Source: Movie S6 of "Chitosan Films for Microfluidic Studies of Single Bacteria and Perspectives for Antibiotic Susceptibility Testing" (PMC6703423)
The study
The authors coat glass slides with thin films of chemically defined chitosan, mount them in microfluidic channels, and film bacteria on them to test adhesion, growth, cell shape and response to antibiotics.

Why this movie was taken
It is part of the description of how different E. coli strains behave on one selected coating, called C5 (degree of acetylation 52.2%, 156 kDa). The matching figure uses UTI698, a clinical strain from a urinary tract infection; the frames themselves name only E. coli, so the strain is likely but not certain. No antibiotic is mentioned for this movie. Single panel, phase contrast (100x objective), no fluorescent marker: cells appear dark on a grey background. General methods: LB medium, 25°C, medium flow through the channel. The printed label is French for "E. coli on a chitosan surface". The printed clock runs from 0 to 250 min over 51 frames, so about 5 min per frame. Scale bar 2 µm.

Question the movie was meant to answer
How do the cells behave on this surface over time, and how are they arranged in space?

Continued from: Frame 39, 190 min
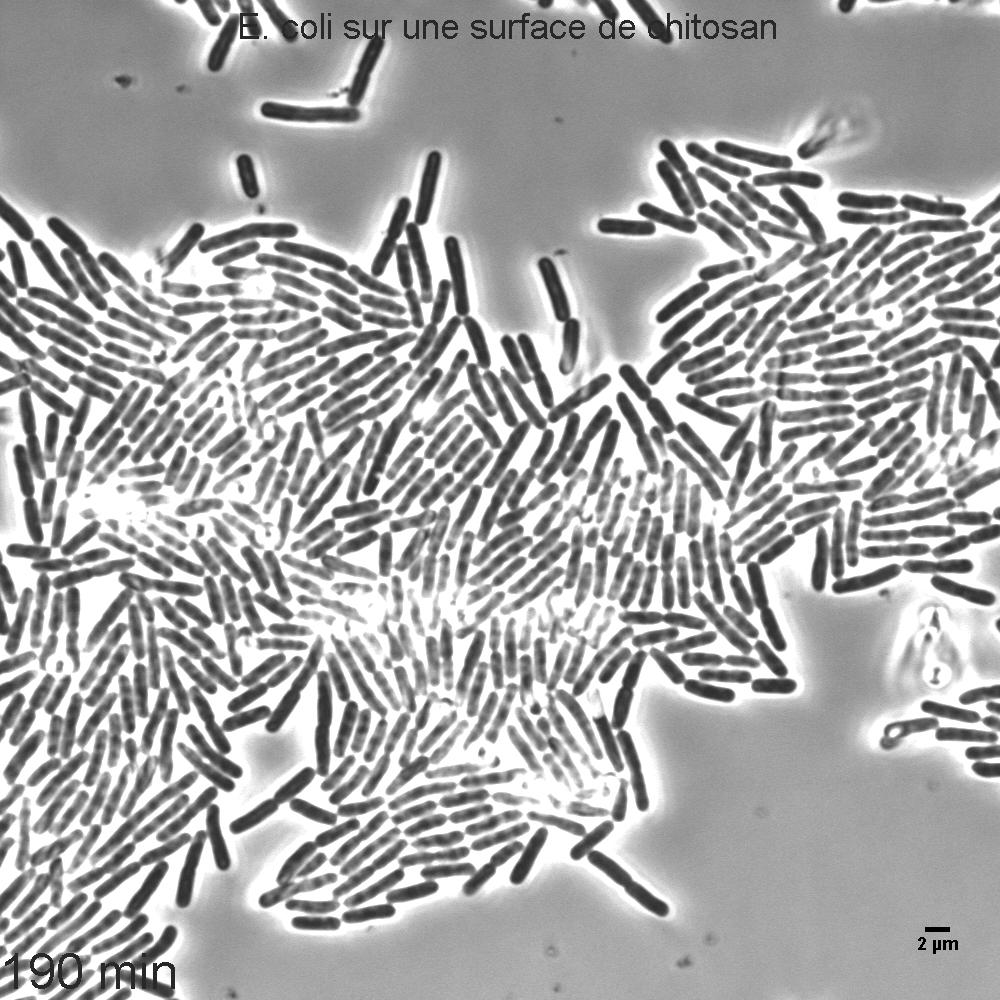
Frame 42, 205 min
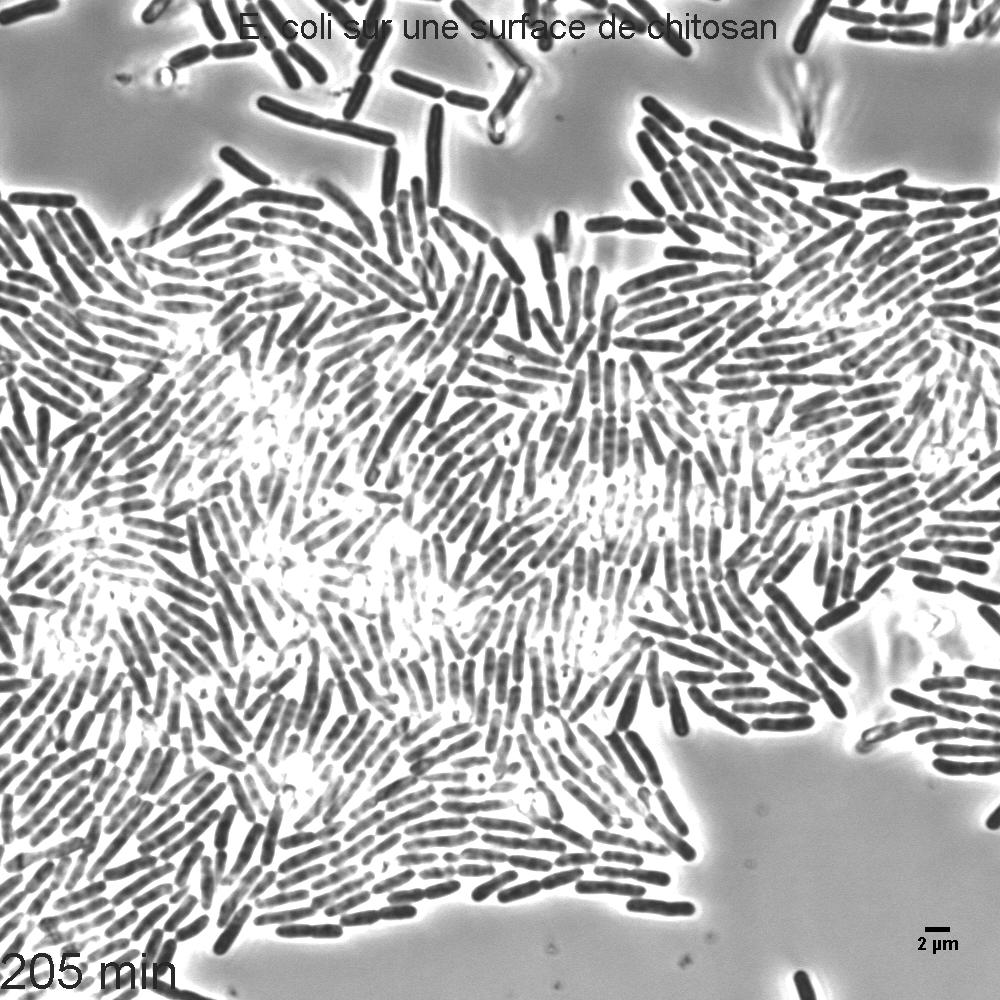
The sheet has closed its last deep cleft on the left and turned it almost at once into a compression site. By 195 min, rods advancing from both sides fill the small cell-free pocket, and the shallow bridging rod swings steep. By 200 min it stands nearly parallel to its neighbours, and by 205 min a bright, irregular patch lies at the meeting point. This sequence supports the earlier inference that lost lateral space pushes rods up or over each other; similar patches now spread through the interior, where strong halos prevent counting layers.

The lower margin relieves pressure differently: protruding end rods fold back, so many border cells now lie along the edge, as at the rim of other growing E. coli monolayers (PMC6180060).

The two damaged rods do not recover. One keeps a dark body of about 4.7 µm, some 3 µm shorter than before, while its transparent end fades; the other is now split by a sharp-edged clear gap. Neighbours beside them keep their outlines, so the damage looks local. The lone arrested rod can still be picked out at 200 min, unlengthened.

Growth outside the crowd remains fast. A long rod above the middle group lengthens about 1.4-fold in 15 minutes to about 11 µm, constricts and reaches the advancing margin. Nearby, two rods first seen at 195 min were probably captured from the flow; one, already constricted, elongates into a clear pair.

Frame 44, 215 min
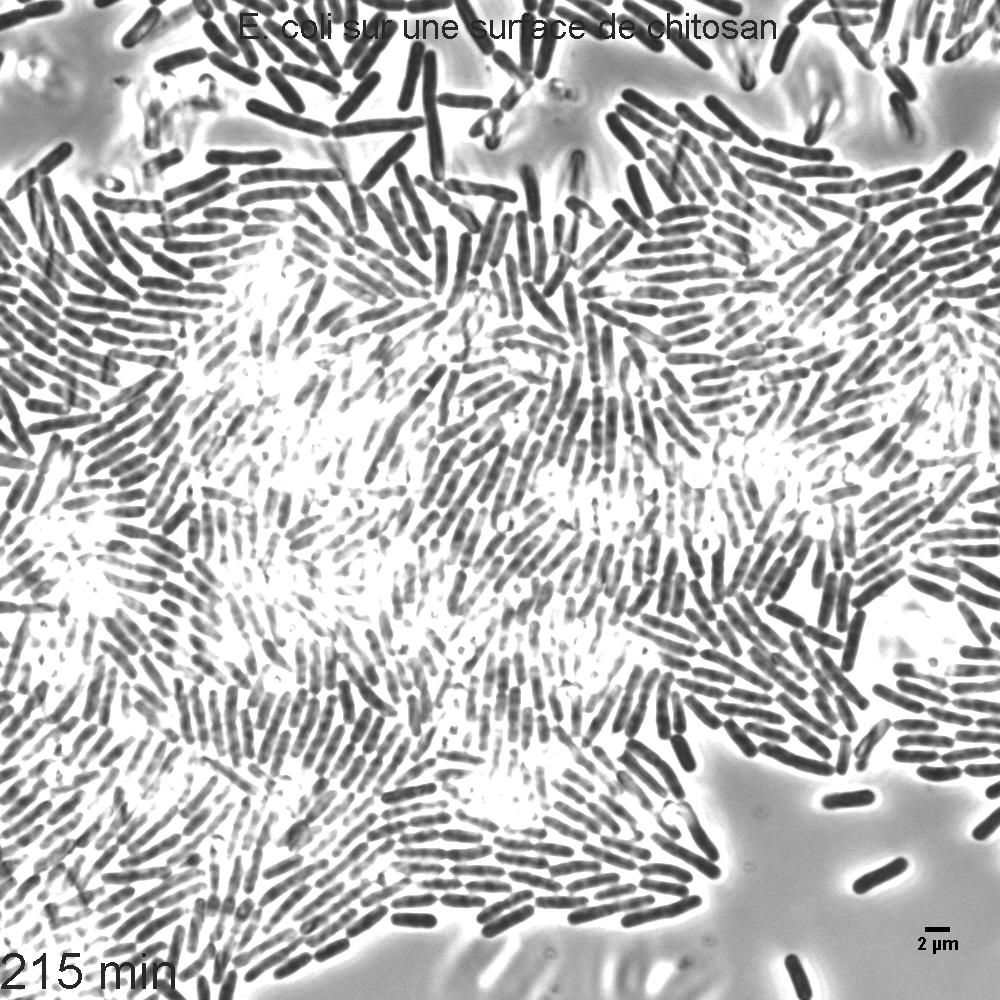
The crowded sheet is still thickening in its interior while its last open spaces fill. The strongly phase-bright interior spreads, and more rods lie obliquely across the rows at the left and right, so a partial second layer now seems likely. Cells squeezed upward would explain this, but some may have landed from above.

The notch between the middle and right groups fills with rods, and edge rods close around the pocket at right. Above the middle group, a steep rod about 8 µm long extends roughly 1.3-fold in 10 minutes, while a hanging rod swings oblique as the margin rises to meet it.

Traffic from the medium is increasing: two sharp rods lie on previously bare film at 215 min, and blurred cells appear over the open film above and below the sheet. These could be cells shed from crowded growth upstream, though no departure is visible. At the upper right, a rod sharp only at one end is probably held by that pole, with its body tilted into the flow.

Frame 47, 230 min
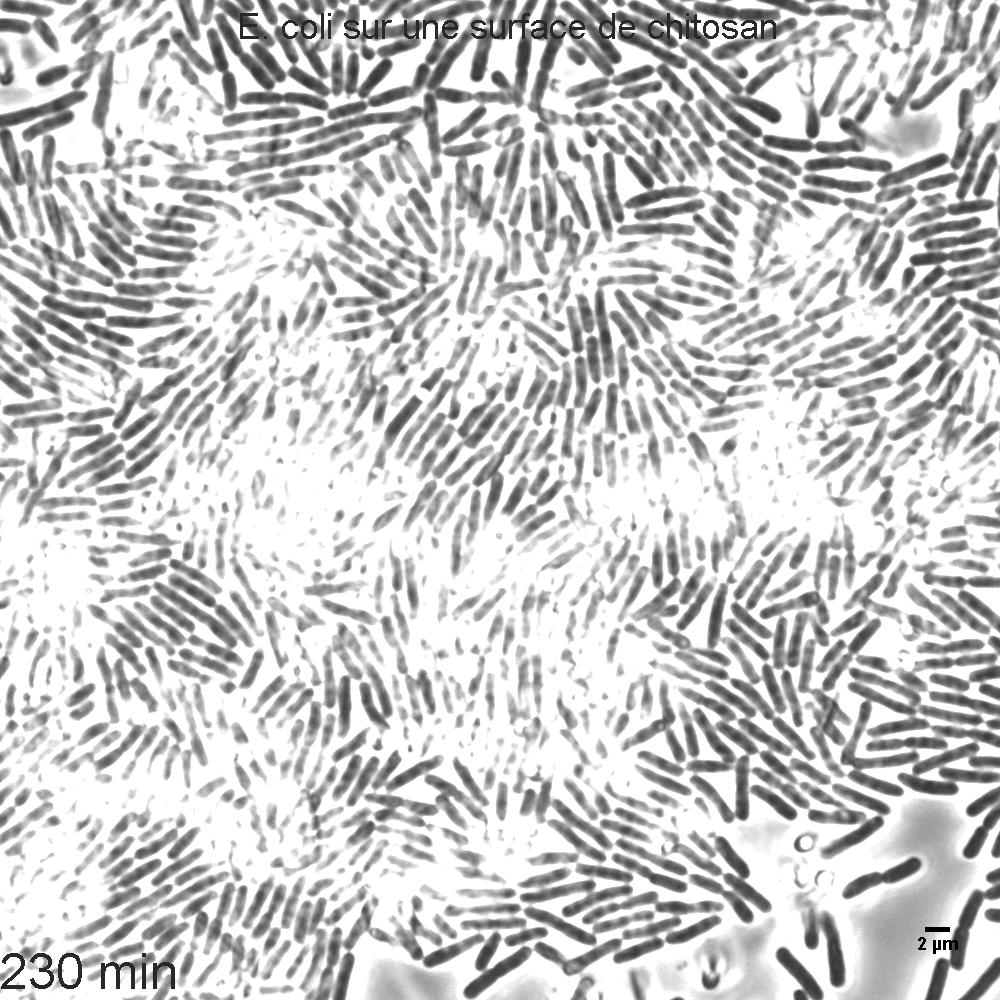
The attached populations are approaching confluence, because growth at the margins is consuming the remaining bare film. The strip between the sheet and the cells above it closes along most of its length, leaving remnants mainly near the upper corners, and the right-hand pocket fills. As the upper edges meet, shallow-lying rods pack into long parallel rows while the hanging rod is absorbed among steep neighbours, so contact from both sides probably aligns cells.

Growth remains fast where there is room: the sharp rod on open film at the lower right lengthens about 1.3-fold in 15 minutes and pinches near mid-cell, again fitting a doubling time near 40 minutes. The other rod shifts about 3 µm and tilts as the margin reaches it, suggesting that growth pressure can overcome its adhesion.

More rods appear on the film, with tilted or ring-like cells beside the edge, probably arrivals or cells lifted from the sheet. The interior looks increasingly broken and phase-bright, consistent with further stacking, though halos hide the layers and division there cannot be followed.

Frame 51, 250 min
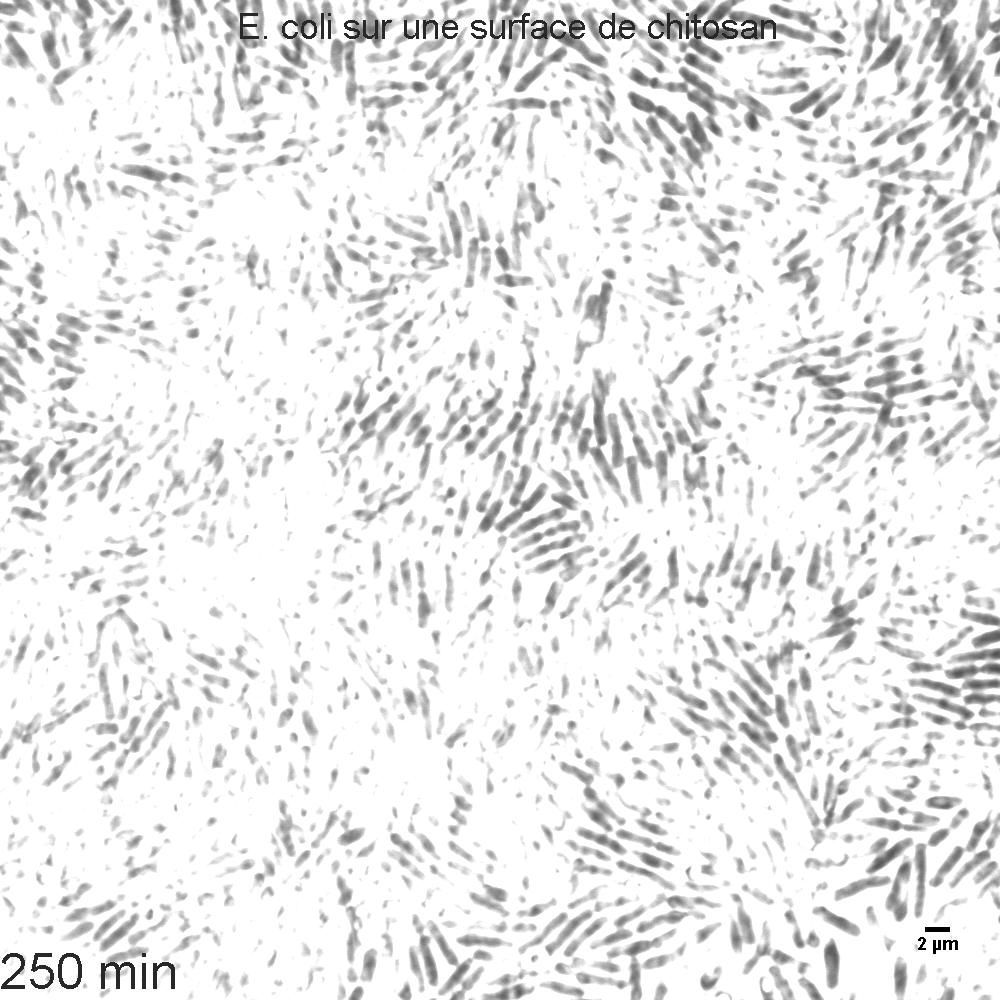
The population has reached near-confluence, and continued growth now probably thickens the layer rather than spreading it. The upper remnants of open film close first. The lower-right opening shrinks through 240 min and is no longer recognisable as bare film by 250 min, though halos between its separate rods may hide small gaps.

Flat, ordered patches are fading even where packing had been good. At the top of the central fan, a file of steep rods still lies flat at 240 min; by 245 min a bright zone interrupts it and by 250 min only irregular remnants stay dark there, while fanned rods just below can still be read. Trapped rods may have lifted or become overlain. However, every region pales together between 235 and 245 min, including the thinly occupied lower-right corner, so a change of focus or illumination, or cells overhead, adds to this loss of contrast. The broken outlines therefore do not demonstrate lysis, nor do they measure thickness.

The surviving parallel patches contain rods of ordinary length. Overall, C5 held cells while allowing division and sliding: lineages became aligned domains, then a crowded, probably multilayered film. Late growth rate cannot be read, nor can the fates of the lone rod and of the two rods that stopped dividing.

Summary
C5 chitosan holds E. coli firmly enough to resist flow, yet lets the cells elongate, divide, slide and pivot. At 0 min ten separate single rods or short chains lie on the film, several already constricted. All but one visibly grow, doubling in roughly 40 min while growth can be followed. Daughters stay attached. Elongation under surface friction probably compresses the chains, so inner sisters slip side by side (35 min) and chains fold at recent division sites (50–120 min). Neighbouring lineages meet from about 75 min, and crowding turns their rods into locally parallel patches. By 155 min these are fusing into a connected, mostly single-layer sheet. Once inner cells cannot push outward fast enough, some probably tilt or ride over others: overlaps appear from about 130 min and bright, irregular spots multiply from 165 min. Margins keep spreading and newcomers arrive until near-confluence at 250 min, when the layer is crowded and probably stacked. Lysis or filamentation is not widespread, but two rods stop dividing, reach about 8 and 11 µm, and look damaged from 180–190 min.

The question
The movie answers clearly for the first 155 min and partly afterwards. Attached cells grow, divide and keep their progeny beside them, with no group seen washing away. In space, scattered rods and end-to-end chains (0 min) become staggered, branching clusters (100 min), then a fused mosaic of parallel patches with free-growing edges (175 min), then a near-confluent, probably multilayered film (205–250 min). Lineages thus spread as contiguous clusters, although later arrivals blur their origins. Strong halos, and a field-wide loss of contrast after 235 min, hide layer number, late growth rate and interior division. Companion movies on C5 show E. coli K-12 doubling about as fast with the same side-by-side slipping, and K. pneumoniae forming compact colonies that also turn bright inside. The pattern is therefore not special to this strain; without another coating alongside, it cannot be assigned to C5 chemistry.

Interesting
One attached rod stayed 5.4 µm long and undivided while its neighbours doubled repeatedly, up to at least 200 min. It could be dormant, damaged or dead. Two others failed differently: they grew without dividing, and later one showed a transparent end with a shrinking dark body, the other pale bites and a sharp gap. That division failed is well supported; that they died by cytoplasm retracting from the wall is probable, its cause unknown. A membrane-integrity dye with growth and DNA-damage reporters would separate these, and would matter for antibiotic tests, where such cells could be mistaken for drug effects.

Several lifting sites begin where differently aligned patches meet. Mismatched packing may concentrate compression and tip rods upright; compression is known to drive E. coli microcolonies out of plane near their centre (PMC4208374). I am moderately confident of lifting, less of the role of alignment. Confocal imaging of fluorescent cells, with orientation maps, could test it; a viability dye would check for local death.

Rods appearing on open film from about 170 min elongate and divide, so the surface probably keeps recruiting cells from flow. Recruitment is likely, but its source is unknown: shedding upstream or suspended cells. Differently labelled upstream and downstream populations, under cell-free inflow, would tell, and would show how much recruitment inflates apparent growth.

